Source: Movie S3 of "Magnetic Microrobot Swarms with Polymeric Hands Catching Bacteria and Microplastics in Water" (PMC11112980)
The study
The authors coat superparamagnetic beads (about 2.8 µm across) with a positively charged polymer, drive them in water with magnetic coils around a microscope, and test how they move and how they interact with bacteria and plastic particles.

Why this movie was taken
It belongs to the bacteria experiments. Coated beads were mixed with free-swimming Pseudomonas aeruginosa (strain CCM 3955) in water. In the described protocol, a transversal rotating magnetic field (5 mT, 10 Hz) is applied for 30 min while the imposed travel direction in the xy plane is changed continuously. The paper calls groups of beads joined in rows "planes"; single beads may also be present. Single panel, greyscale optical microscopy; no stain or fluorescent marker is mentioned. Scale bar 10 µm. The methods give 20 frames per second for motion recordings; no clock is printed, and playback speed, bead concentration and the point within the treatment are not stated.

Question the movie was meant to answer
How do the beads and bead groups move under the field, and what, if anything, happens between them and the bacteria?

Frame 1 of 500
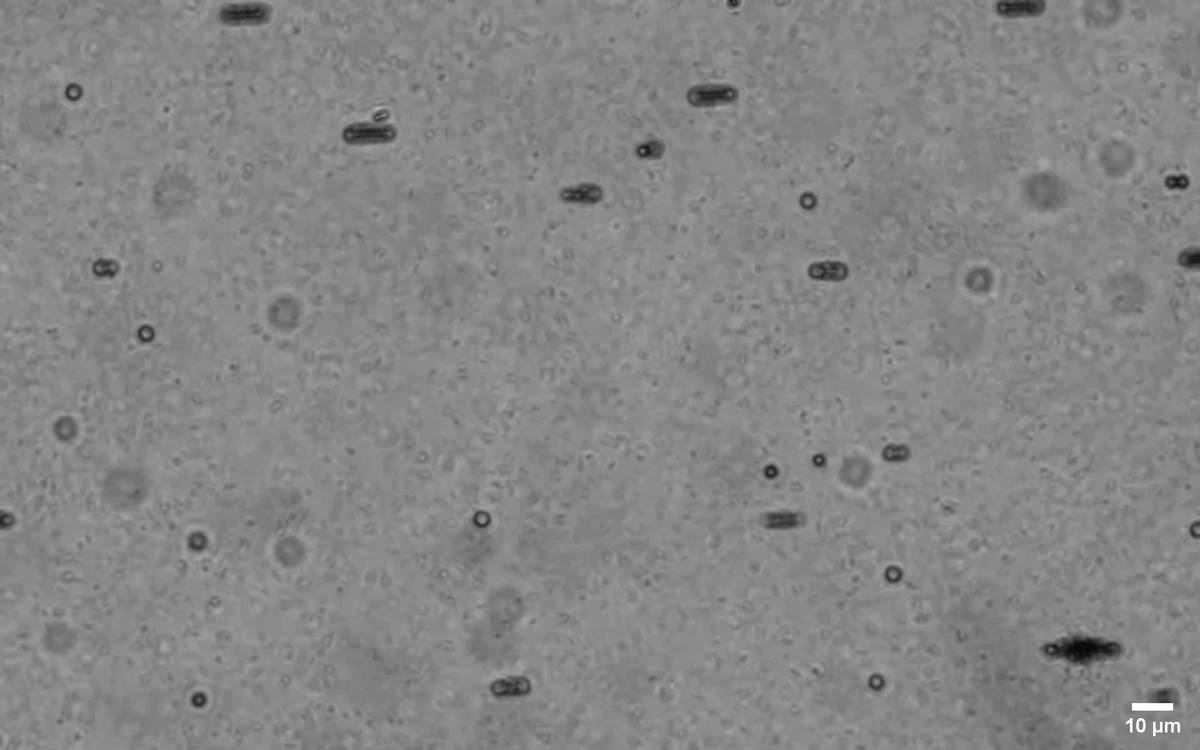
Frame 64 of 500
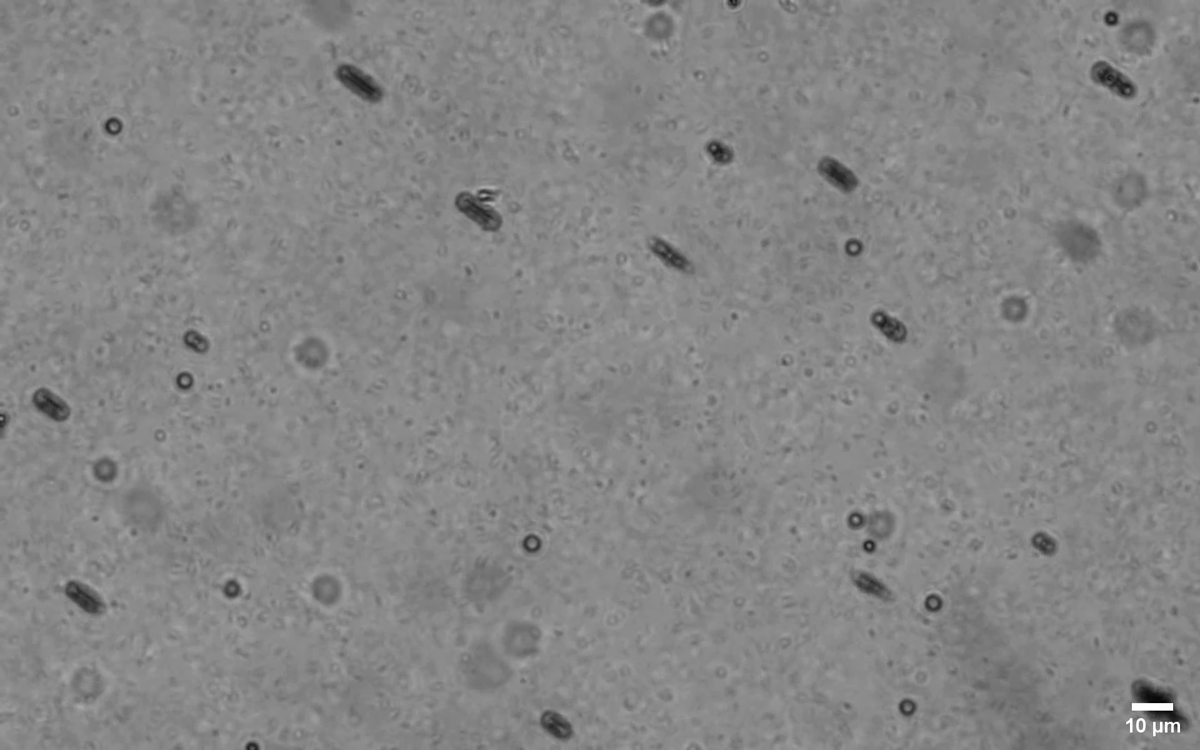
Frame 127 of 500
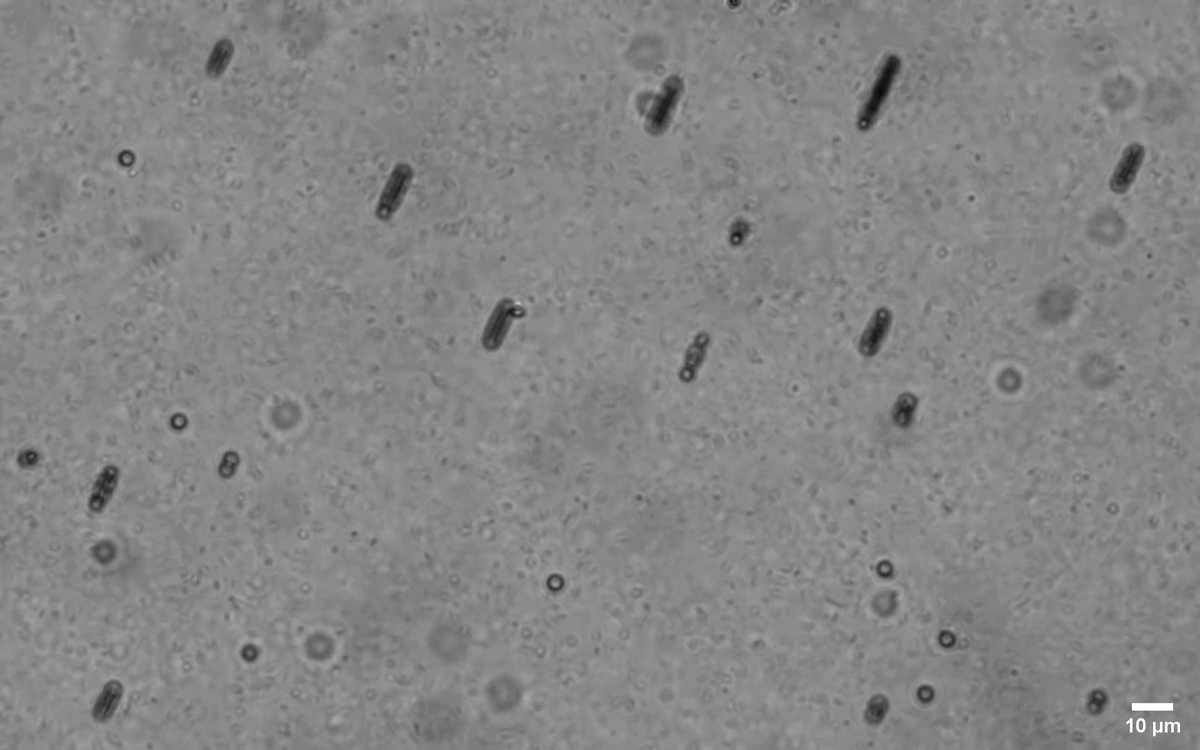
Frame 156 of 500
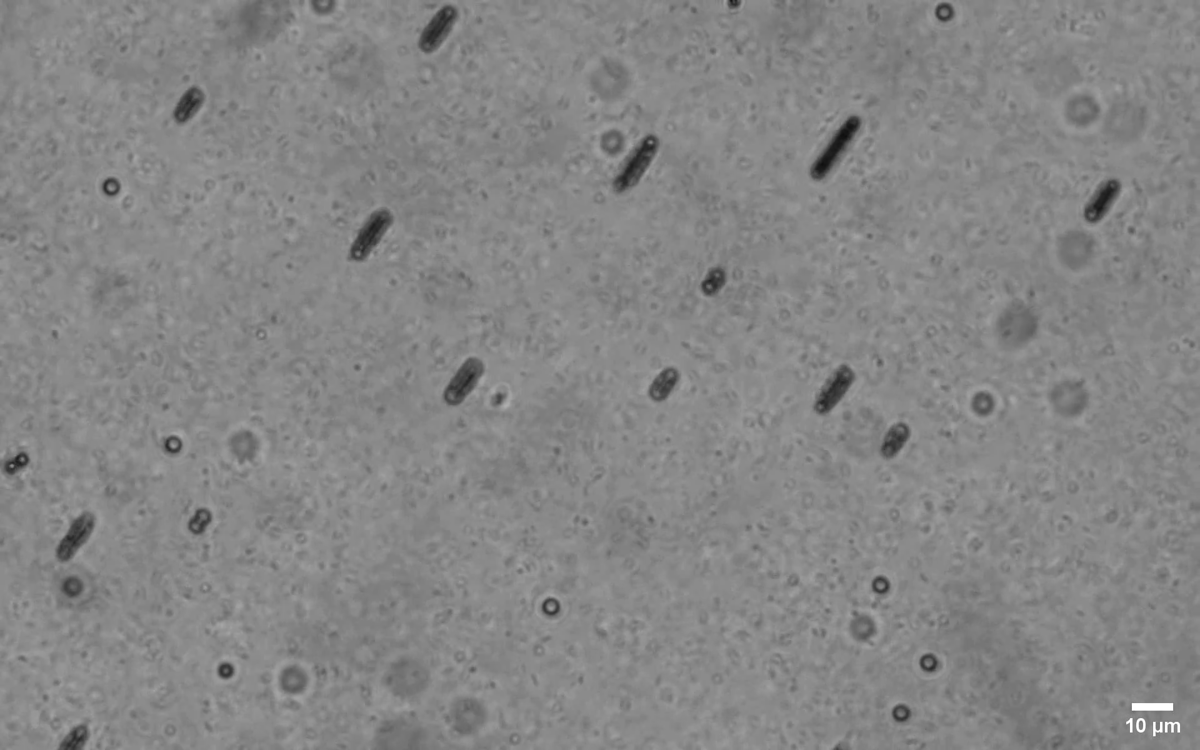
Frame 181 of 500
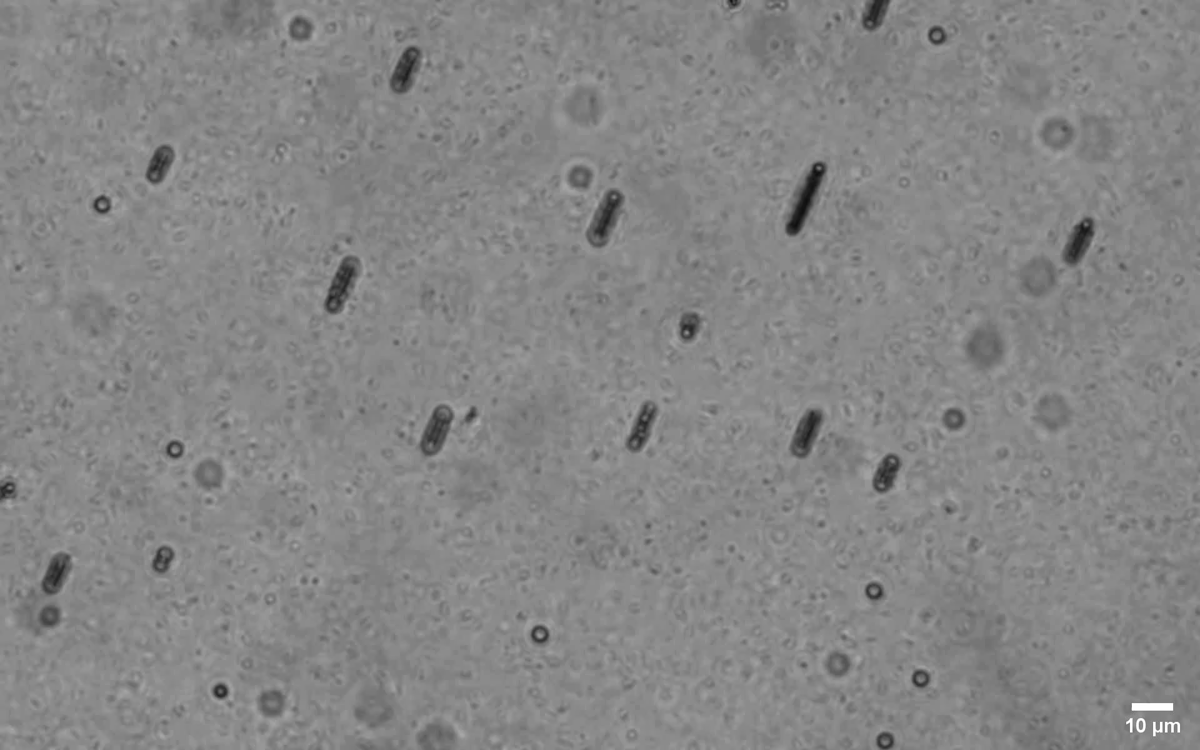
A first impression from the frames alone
The planes may act more as slipping stirrers than as rolling wheels. Seen: groups travel about 0.4-0.5 µm per frame, while specks drift at 0.2-0.3 and turn with every steering change. Established: without slip, a wheel travels at its rim speed. Inference: at 10 Hz a group of about 5 µm radius would have a rim speed near 300 µm/s, against 8-10 µm/s of travel at 20 frames per second, so only a few percent of the rotation would become travel. Most would drive fluid instead. This could explain why so much water, and most specks with it, moves at a sizeable fraction of collector speed, why size predicts speed poorly, and why weakly held cells could be peeled off by shear.

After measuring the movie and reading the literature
Bead wheels mostly slip and stir the water
In the few magnetically spun bead sheets whose turning could be timed (4 of 13 in this movie), the sheet travelled at under a tenth of its rim speed, and bacteria-sized specks near sheets were carried along in the same direction; this slipping is already known for such 'microwheels'.

The first reader proposed that the bead planes are slipping stirrers rather than rolling wheels. The motion described is there, slip is supported where it could be timed, one number is wrong, and two inferences fail or stay untested.

What could not be tested comes first. There is no film of bacteria with the field off, flow was not measured at several heights, and peeling of cells by shear was not examined. Rotation could be timed in only 4 of 13 groups, and one of these disagrees between halves of its record.

Groups travel at about 0.4-0.5 um per frame; bacteria-sized specks drift at 0.15-0.25. Speck heading stays within about 10 degrees of group heading in 24 of 26 steering windows. Drift falls from 1.53 px/frame within 10 um of a group to 0.67 beyond 30 um, in 10 of 10 time blocks, with no gradient around lone beads. In clean-water S1, stuck beads stay still and motion nearly stops when planes stop turning. Against this, single and defocused beads in S3 show no distance dependence, and the far drift may be partly bulk flow.

The reader assumed 10 Hz. The four timed groups turn at 0.107-0.1665 turns per frame, about 2.1-3.3 Hz at 20 frames per second. Image autocorrelation agrees, and shuffled records pass the test 0 of 195 times. Rim speed is then about 100-140 um/s, not 300, and travel is 6.5-9.9% of it. In S1, 8 of 18 groups give 12-22%. Rolling without slip would need about a tenth of the measured rotation. Larger groups seem to turn slower, but that rests on four groups here and a non-significant trend in S1. Two other groups show a peak compatible with 10 Hz.

Size predicts speed poorly in S3 (rho 0.33, 16 groups) but well in S1 (rho 0.84, 39 groups), which also slips. Slip therefore does not explain it.

Figures 2, 3 and 5 and the supplement text show speed against bead number, simulated flow at one common angular velocity, and capture with and without motion. No measured rotation, slip or speck drift was found there or in the passages read.

The mechanism is known. Tasci and colleagues state that microwheels spin much faster than they roll, and a later paper plots rotation against a one-over-radius line. What remains is a modest correction for this system: rates for a few planes, and a measured drift of specks around them.

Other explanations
1) Stage or bulk chamber drift. For: everything in S3 moves the same way, 0.67 px/frame remains far from groups, and S3 has no identified fixed marker; single and defocused beads show no distance dependence. Against: speck gradient, steering, S1 stuck beads still. Main cause 7%; contributes to the far field 25%. 2) Planes turn in step with 10 Hz. For: groups 43 and 36 have a lag-2 image peak, as 10 Hz at 20 fps would give; nine groups are unresolved. Against: four groups recur at 6-9 frames. Aliasing, or wrong stated rates, for the four: 10%; slip would then be larger if the true rate were higher. For other groups: cannot tell. 3) Rolling without slip: refuted for the timed groups, <1%. 4) Specks swim or are attracted to groups. Against: shared heading, and similar drift ahead of, behind and beside groups. 3%. 5) Diffraction halo. Against: gradient passes 120 px and is absent around single beads. 3%.

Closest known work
PMC4725760 (Tasci 2016; opened by passages) is nearest: superparamagnetic bead wheels 'spin much faster than they roll' on a fluid layer, with wet friction and size-dependent speed. Differs: 4.5 um beads in SDS, no bacteria. PMC8948265 (2022; opened by passages): measures rotation from spectral peaks, angular velocity against radius with an omega ~ 1/R line, in a 3.7 mT, 40 Hz field; shear from omega R - V. Same slip and size trend; differs in beads and absence of bacteria. PMC6547653 (flow above roller carpets): abstract only, a check. Left as new: only the numbers for this system and the speck drift gradient around its planes.

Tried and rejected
Global speck correlation alone could not separate stage drift from pumping; replaced by distance bins with a single-bead control. Length spectra alone mixed harmonics. Comb fits failed for 9 of 13 S3 and 10 of 18 S1 groups; their half-split rates mostly disagree and scores are at shuffle level, so they are not counted. Group 66 half-split disagreement kept as a negative. Rotation against size: S3 rho -1.0 but n=4; S1 rho -0.60, p 0.11, n=8. S1 tilting planes had already stopped spinning; flat planes are nearly static. No distance dependence for S3 single (rho -0.11, p 0.20) or defocused beads (rho 0.08, p 0.36). Group speed against size in S3 not significant. First long correlation run returned nothing.

